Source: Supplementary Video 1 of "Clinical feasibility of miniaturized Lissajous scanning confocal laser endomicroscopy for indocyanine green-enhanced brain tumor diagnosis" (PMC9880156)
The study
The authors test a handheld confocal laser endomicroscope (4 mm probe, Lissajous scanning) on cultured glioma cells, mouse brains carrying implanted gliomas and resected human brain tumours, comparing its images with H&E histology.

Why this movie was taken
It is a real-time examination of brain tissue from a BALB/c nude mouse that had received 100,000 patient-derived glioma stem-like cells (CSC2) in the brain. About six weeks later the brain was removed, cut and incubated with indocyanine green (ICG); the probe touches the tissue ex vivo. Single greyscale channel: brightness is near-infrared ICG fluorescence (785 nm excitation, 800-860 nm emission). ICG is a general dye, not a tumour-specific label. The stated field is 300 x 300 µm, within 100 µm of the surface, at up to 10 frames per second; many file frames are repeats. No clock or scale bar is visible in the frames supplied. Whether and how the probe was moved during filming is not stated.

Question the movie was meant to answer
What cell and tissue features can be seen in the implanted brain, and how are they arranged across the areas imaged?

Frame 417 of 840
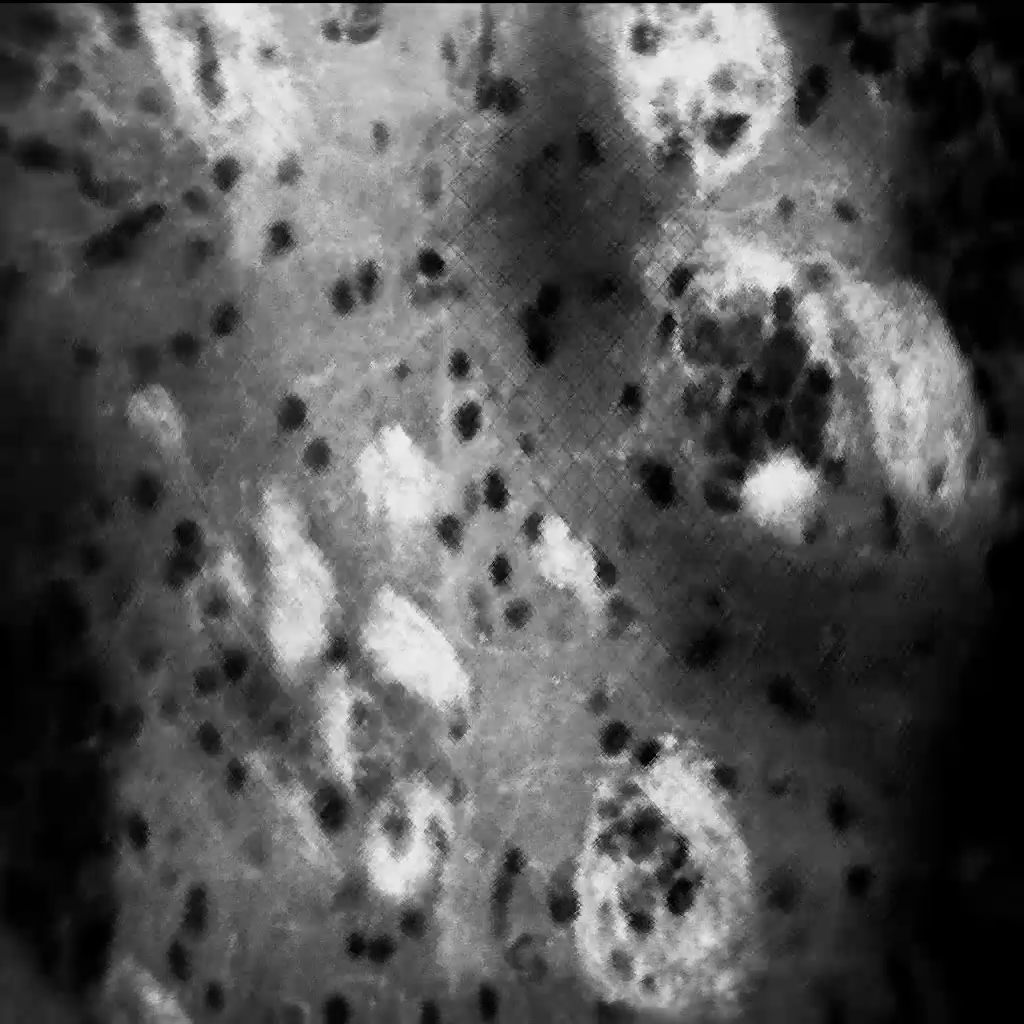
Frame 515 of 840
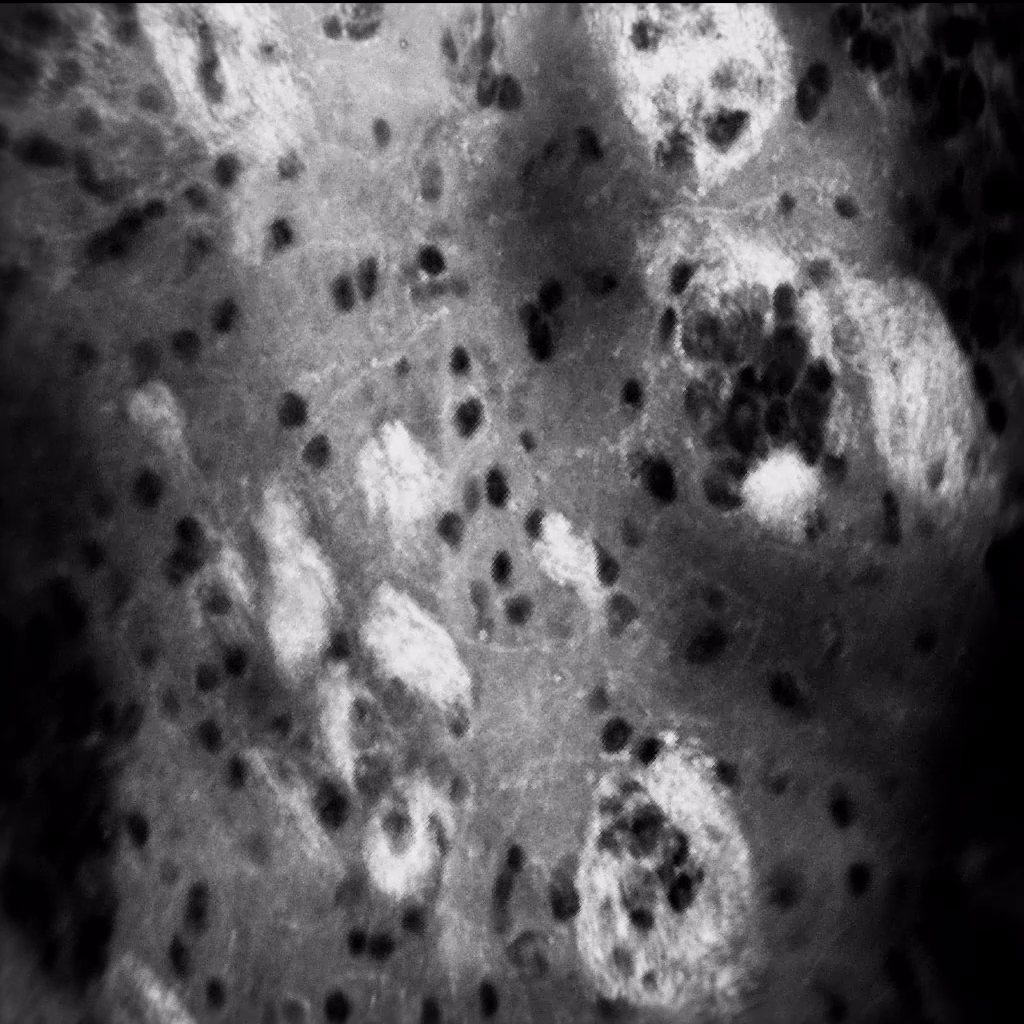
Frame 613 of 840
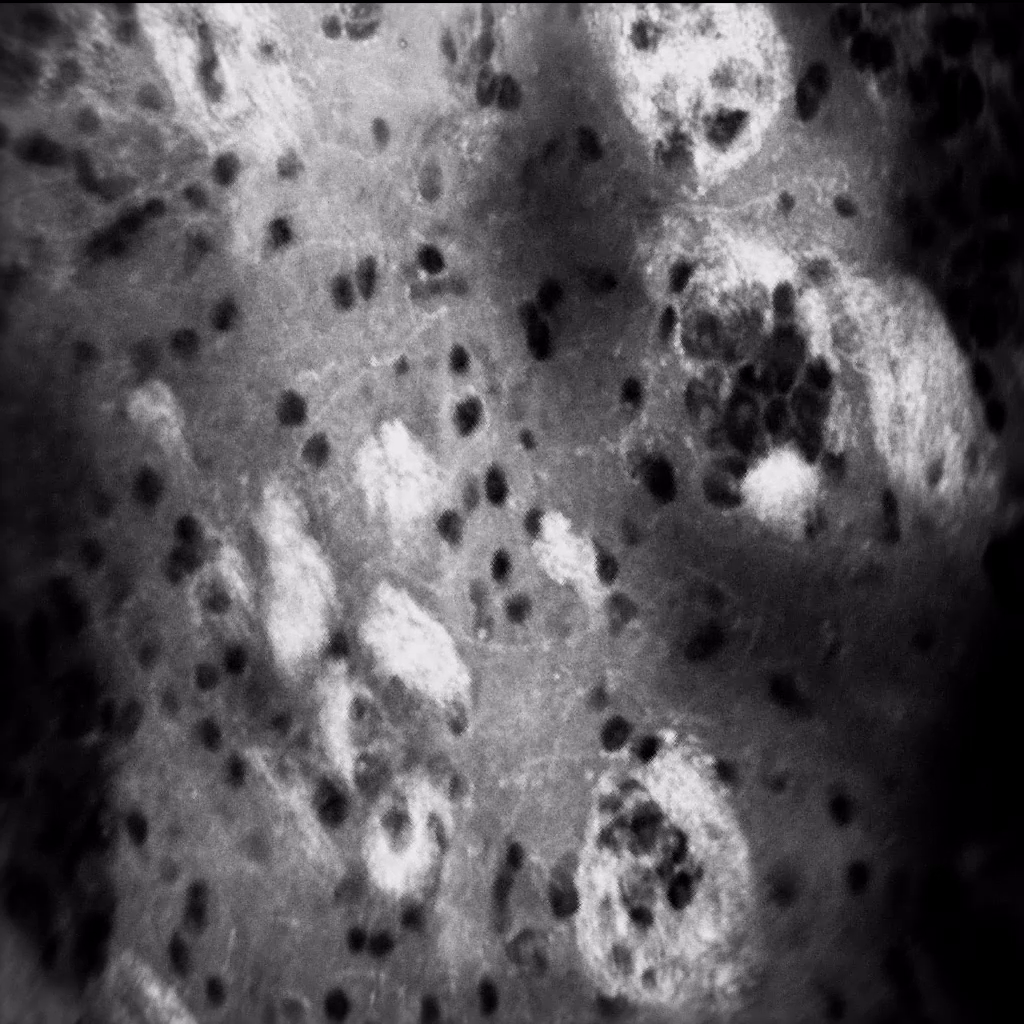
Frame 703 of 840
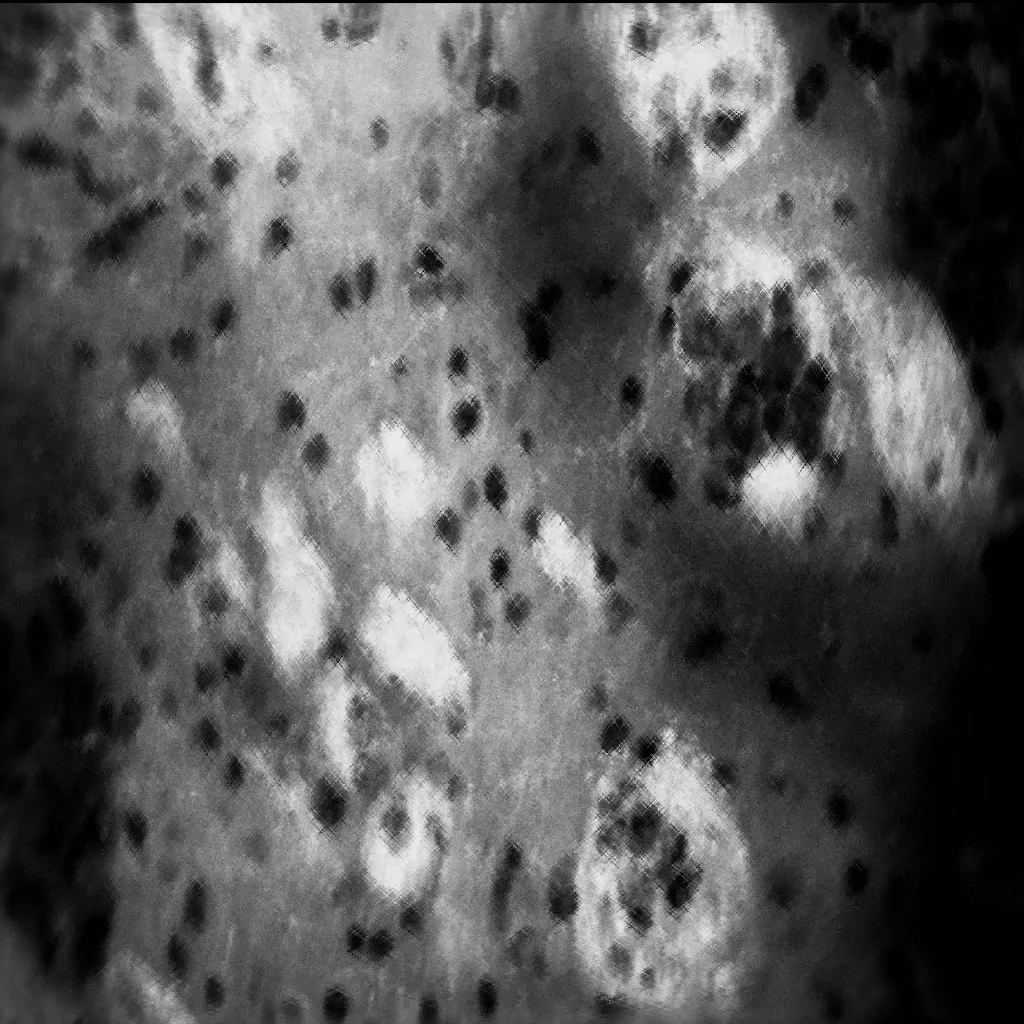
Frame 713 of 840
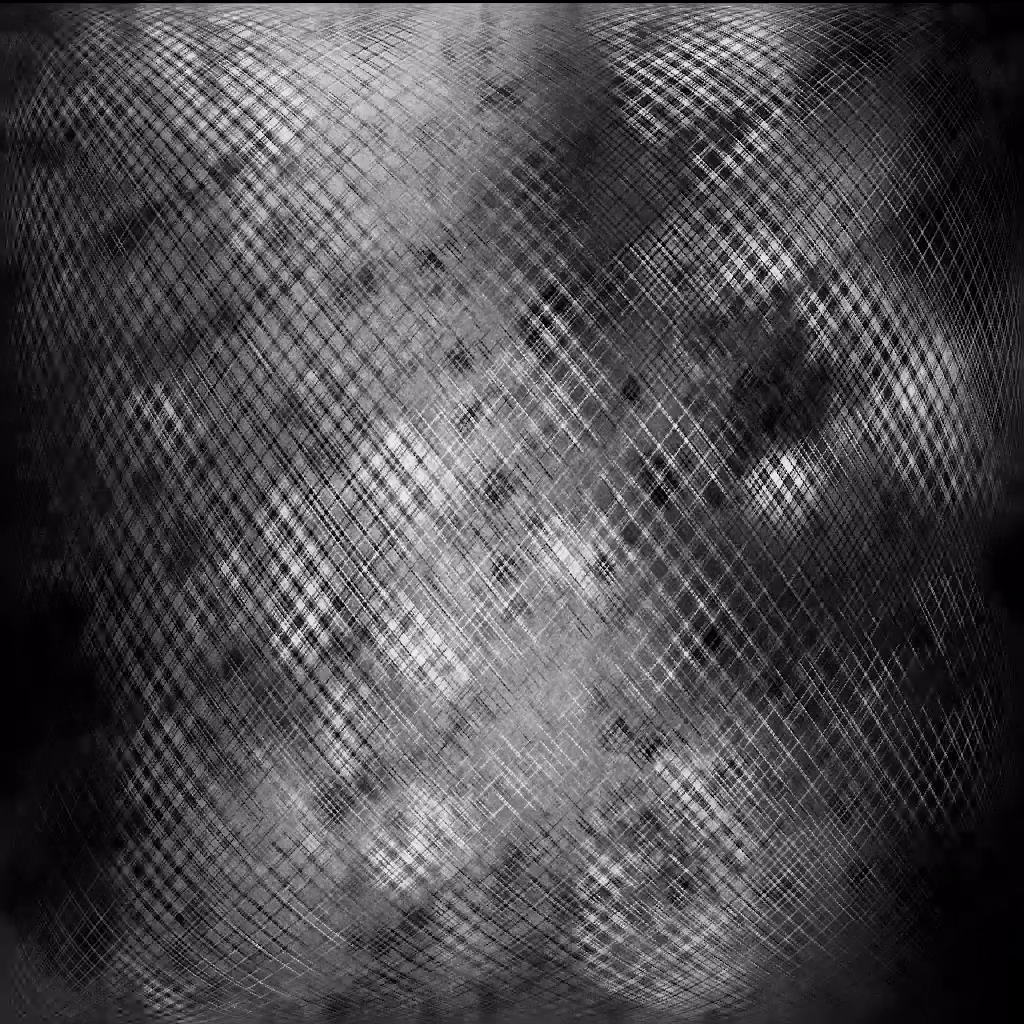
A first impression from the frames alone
Neighbouring fascicles form a graded series from cell-free to almost fully replaced by cells. Seen: in one piece of tissue some bright ovals hold no resolved cells, some one or two, and one about a dozen. Another is a thin bright rim around a dark cellular core, and the compact cluster keeps bright matrix only at its ends and flank. Well-spaced somata lie between them. Established: some human glioma stem cell grafts follow striatal axon bundles. Inference: these could be successive stages of glioma filling single fascicles while sparing the neuropil. Since adjacent bundles differ so strongly, entry may be a rare event followed by local growth. Resident glia, perivascular cuffs and section angle are alternatives.

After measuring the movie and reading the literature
Brain fibre bundles unevenly filled with cells
In one mouse brain carrying a human brain-tumour graft, 5 of 11 outlined bright bundles held no visible cells, 5 held some, and one was more than half taken up by packed dark cells. Uneven tumour spread is the likely reason, but nothing in the movie identifies the cells or shows stages in time.

The tests that would settle this finding are missing: no human-cell, myelin, vessel or oligodendrocyte marker on this tissue, no depth stack and no ungrafted striatum. What follows is one optical plane of one animal.

The striatum is threaded with compact bundles of myelinated axons, which here appear to be the bright, often striped ovals in greyer neuropil. The first reader's description holds. At frame 515, 5 of 11 outlined ovals contain no resolved cells, 3 contain one or two, 2 contain five to ten, and one compact cluster contains about eighteen, with bright matrix left at its ends and flank. Only that one is more than half dark (0.57). The pattern survives changes of threshold and is the same in seven frames between 417 and 701.

The likely meaning is uneven colonisation of bundles by the graft (about 65%). The source paper points that way: its CSC2 margin shows rounded nests of large cells on H&E, paired with a bright oval partly filled with cells beside a complete nest starred as invasive cells. The passages read do not name fascicles or count cells per bundle.

Several measurements do not help. Cell size separates neither bundle cells nor the obvious nest from the rest of the field. Pooled cell density in the bundles (2.47 per 1000 um2) is no higher than in the rest of the lit field (2.59), although that reference includes other crowded tissue. Selective filling with sparing of neuropil is therefore an impression from the images, not a count.

'Stages' is untested. The large oval shows the same cells from frame 59 to 839, so a bundle that looks empty may be full at another level. Cell number and density rise with profile size (Spearman 0.87 and 0.78). Size is not sufficient, since two wide fascicles hold one cell each. Rare entry with local growth is weaker: the spread exceeds chance only marginally (p=0.043) and not without the compact cluster (p=0.24).

Neither other movie can test this. Reactive oligodendroglia remain a real rival, because they multiply preferentially inside striatal bundles after haemorrhage.

The kind of finding is known. In mouse glioblastoma, striatal white matter is preferred, high- and low-infiltrated regions coexist, and axon loss follows tumour load bundle by bundle. Human stem-cell grafts follow striatal bundles. What is left is an unlabelled CSC2 example and a hint of a link with bundle size, which needs serial sections with human nuclear antigen and MBP.

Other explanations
1. Section plane and calibre (about 50% as a contributor, about 15% as the whole cause). For: count and density rise with area; one plane only; a bundle filled at one level can look empty at another. Against: 2 of the 5 profiles above 1400 um2 (I and K) hold one cell each, so calibre alone does not explain it. Section level remains untested.

2. Resident or reactive oligodendroglia (about 15% for crowded bundles; likely for single cells in B, I and K). For: after haemorrhage in rat striatum, Olig2+ cells rise about 11-fold and preferentially inside bundles (PMC4873533); cell size does not separate the populations here. Against: packed cells displace matrix in J and M, and H&E nests in this model hold large cells.

3. Perivascular cuffs or vessels in cross-section (about 10%, perhaps for M or N). For: gliomas also follow vessels (established knowledge). Against: no consistent central lumen, and bright matrix in A, H and I looks fibrous. No vessel marker.

4. Optical artefact (under 5% for the range at frame 515). For: edge shading doubled A's dark share at frame 839, and J's core was unresolved in frames 59-125. Against: the pattern is stable across thresholds and seven frames, and individual cells resolve.

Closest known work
PMC12507684 (opened): nearest. In induced mouse glioblastoma, tumour cells preferentially colonise striatal white matter; axon signal in individual bundles falls as tumour density rises; high- and low-infiltrated white matter is marked in the same striatum. Same: bundle-by-bundle variation in tumour load with loss of bundle content. Differs: mouse tumour model with markers and time course. Left as new here: an unlabelled CSC2 example and a hint, from 11 profiles, that cell load rises with profile size; I saw no such relation in the passages read.

PMC6503361 (opened): human glioma stem cells in mouse striatum migrate along and helically around axon bundles about 100 um wide. Same graft type. Differs: around bundles, no per-bundle occupancy.

PMC8042097 (opened): patient-derived glioma cells in white matter; axonal pathology and demyelination in infiltrated white matter, with electron micrographs of striatal bundles. Differs: fate and ultrastructure, no series of neighbouring bundles.

PMC4873533 (opened): no tumour; reactive oligodendroglia increase inside striatal bundles. This supplies the main cellular rival.

PMC12691114 (search opening only, a check, not opened): stem-like graft with a density gradient in corpus callosum.

PMC9880156: the source (opened).

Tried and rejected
- Reading the movie as a depth stack: rejected, because oval A shows the same cells throughout (r 0.84-0.98).
- Telling tumour from host cells by diameter: failed, because even the obvious nest T does not differ.
- Selective crowding by count: not shown. Pooled bundle density 2.47 against 2.59 per 1000 um2 in the rest of the lit field, with a contaminated reference.
- Frame 839 dark shares: not comparable with frame 515, because edge shading inflates A (0.54 against 0.23).
- Body L in frame 839 as a fully replaced bundle: rejected as unresolved; its automatic density (8.70 per 1000 um2) is unreliable at that contrast.
- N and O at frame 839 (one cell each, dark share 0.46 and 0.15): too dim or cut by the edge to place in the series.
- Ten literature searches found no paper on filling versus bundle size.

